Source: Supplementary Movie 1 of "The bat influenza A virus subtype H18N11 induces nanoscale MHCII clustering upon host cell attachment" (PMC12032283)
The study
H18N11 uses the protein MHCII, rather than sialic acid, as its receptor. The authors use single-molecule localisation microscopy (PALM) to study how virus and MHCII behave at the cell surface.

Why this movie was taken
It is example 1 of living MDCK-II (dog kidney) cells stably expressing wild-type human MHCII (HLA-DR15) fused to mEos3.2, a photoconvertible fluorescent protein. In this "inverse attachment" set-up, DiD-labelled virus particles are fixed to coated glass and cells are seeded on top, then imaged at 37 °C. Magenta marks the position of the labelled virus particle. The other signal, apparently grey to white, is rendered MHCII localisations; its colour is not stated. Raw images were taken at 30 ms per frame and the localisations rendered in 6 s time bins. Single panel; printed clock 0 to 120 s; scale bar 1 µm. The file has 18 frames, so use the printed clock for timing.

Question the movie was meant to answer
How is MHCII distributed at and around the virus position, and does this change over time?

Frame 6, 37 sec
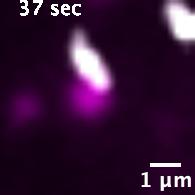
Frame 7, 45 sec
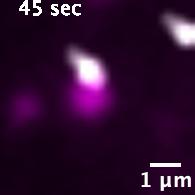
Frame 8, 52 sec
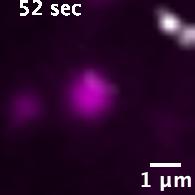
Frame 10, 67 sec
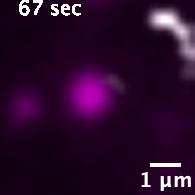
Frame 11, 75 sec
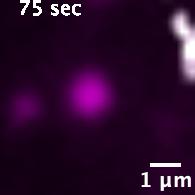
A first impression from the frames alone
Dense MHCII at the virus is lost within one time bin and does not re-form, while virus-free MHCII recovers. Seen: a micrometre-scale MHCII patch is still saturated at 45 s and reduced to a trace at 52 s. It stays absent through 75 s apart from sparse signal at 60 and 67 s. The virus-free structure dims at 52 s but is saturated again at 60 s and bright through 75 s, so a lasting field-wide fall in detection does not explain the loss. No equally dense patch appears elsewhere in view. Established: freely diffusing receptors can disperse over a micrometre in seconds, whereas a multivalent trap should release them gradually. Inference: a loss this collective fits one structure (fold, protrusion, endosome or endocytic carrier) leaving the detected layer better than many receptors unbinding independently. If it went inward at a virus site, it could be a failed uptake attempt against a particle fixed to the glass, but nothing here shows internalisation.

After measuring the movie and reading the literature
Receptor patch by virus vanishes, as patches elsewhere do
A bright patch of the virus's receptor beside one bat-influenza particle stuck to glass disappears within one movie frame and stays away, but similar patches away from any visible virus vanish just as abruptly in these movies (9 of 27 steps, against 3 of 28 near virus), and the authors already plot this loss.

What cannot be tested comes first. The movie has no membrane, endosome or focus marker, its virus image does not change between frames, and the raw localisations are not in it. Where the patch went is therefore inference.

What is seen is one event. A dense MHCII patch lies beside a glass-bound H18N11 particle for 45 s and is almost gone in the next frame: signal falls from 181,798 to 13,233 units, and apart from faint specks nothing returns by 127 s. MHCII near the field edge is still at or near saturation at 52-75 s, so detection had not failed everywhere.

Three details change its meaning. The patch was already changing: its centroid was about 1 um from the virus at 37 s, and its area shrank by a third by 45 s. At about 1.7 by 1.1 um it is far larger than the tens-of-nanometre clusters the paper measures. And the supposedly recovering virus-free structure barely dims at 52 s, then has its own abrupt loss at 75-82 s.

A link to the virus needs losses to favour virus sites. They do not: across four movies, 3 of 28 steps near virus and 9 of 27 elsewhere were abrupt. Changing thresholds and distance rules never reversed this, in wild type or mutant. The first reader named equally frequent virus-free losses as what would remove the link. The counts are small and successive steps of one patch are not independent. If anything, losses near virus are rarer, so a stabilising effect is not excluded.

That one structure left the detected layer remains the most likely account, at about even odds. Spreading the patch at the paper's diffusion rates should leave 23-59% of its signal in place, depending on rate and bin spacing; 5% is seen, with almost no halo. Against it, the fall begins before the last step, the display is saturated, and the printed 7.5 s steps, 6 s bins and stated 5 min disagree. Limited sampling of mEos3.2, which blinks over seconds, is a serious rival. Uptake has only indirect support: clathrin and AP-2 at other immobilised influenza particles and endocytosis of crosslinked MHCII.

The source paper already shows these frames and plots the loss in Supplementary Fig. S4k and S4m, calling it dynamic exchange. Its companion reports transient EGFR clusters at immobilised influenza. What is left is a caution: this example never regains its patch, and similar losses happen away from virus. Re-rendering the raw data in shorter, unsaturated bins would be the useful next step.

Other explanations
(1) Sampling and photophysics, about 30%: patch drawn from limited photoconverted or blinking mEos3.2, locally exhausted. For: sparse activation by design; mEos3.2 blinks over seconds; a round virus-free spot in other2 at (56,73) keeps 0.4% after one bin. Against: main patch is large, lasts seven bins and changes shape. Untested: needs localisation counts.
(2) Dispersal or exchange of receptors with surrounding membrane, the authors' reading, about 10%. For: bin spacing uncertain; the fastest molecules come near the seen value. Against: 5% kept against 23-59% predicted at the paper's diffusion values; almost no halo.
(3) Virus-triggered uptake of the patch, about 4%. For: immobilised influenza recruits clathrin and AP-2; crosslinked MHCII is endocytosed. Against: patch far larger than a clathrin pit (established knowledge), off-centre, losses not more frequent at virus (3/28 v 9/27). Untested: no marker.
(4) Local focus change or cell lifting, about 6%. Untestable with an unchanging DiD image.

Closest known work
Nearest: PMC12032283 (source, opened): the same event shown and plotted in S4k and S4m, read as exchange. Left over: only that this example never regains its patch and that equal losses occur away from virus, which is a caution, not a discovery.
PMC12032206 (companion, passages opened): immobilised influenza PR8 under live A549 cells; EGFR clusters at virus 'appeared only transiently', read as exchange; clathrin peaks every 62 s and AP-2 every 74 s. Same type of set-up and phenomenon; different virus and receptor.
PMC7465434 (passages opened): antibody crosslinking causes clathrin-mediated MHCII endocytosis in dendritic cells; no single-site live loss in the passages read.
PMC7536177 (passages opened): blinking over seconds yields apparent clusters; artefact lead.
PMC10397235 (passages opened): live HA clusters form and migrate; viral protein, not receptor.
PMC6148028 (title and abstract only): frustrated endocytosis at integrin clathrin plaques.

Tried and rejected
Repeated or spliced frames as cause: consecutive frames differ. Whole-field detection loss at 52 s: rejected, edge structure at 250-255. Rigid drift: not supported, the two structures move differently. More losses at virus: rejected, 3/28 near v 9/27 far; Fisher p 0.041 (in-field far only) or 0.055 (all), opposite direction, steps not independent. Robustness over three thresholds, four near/far rules and several drop cut-offs, in-field patches only: the near rate never exceeded the far rate in wild type (near 0/12 to 2/17, far 2/6 to 4/8) or in mutant (near 0/6 or 1/7, far 2/9 to 3/7 range), but counts are small, the rules overlap, and the main event itself counts as near or far depending on the rule. Simple diffusion: poor fit, but the input is a saturated image, so the test is rough. DiD refocusing check: not possible.

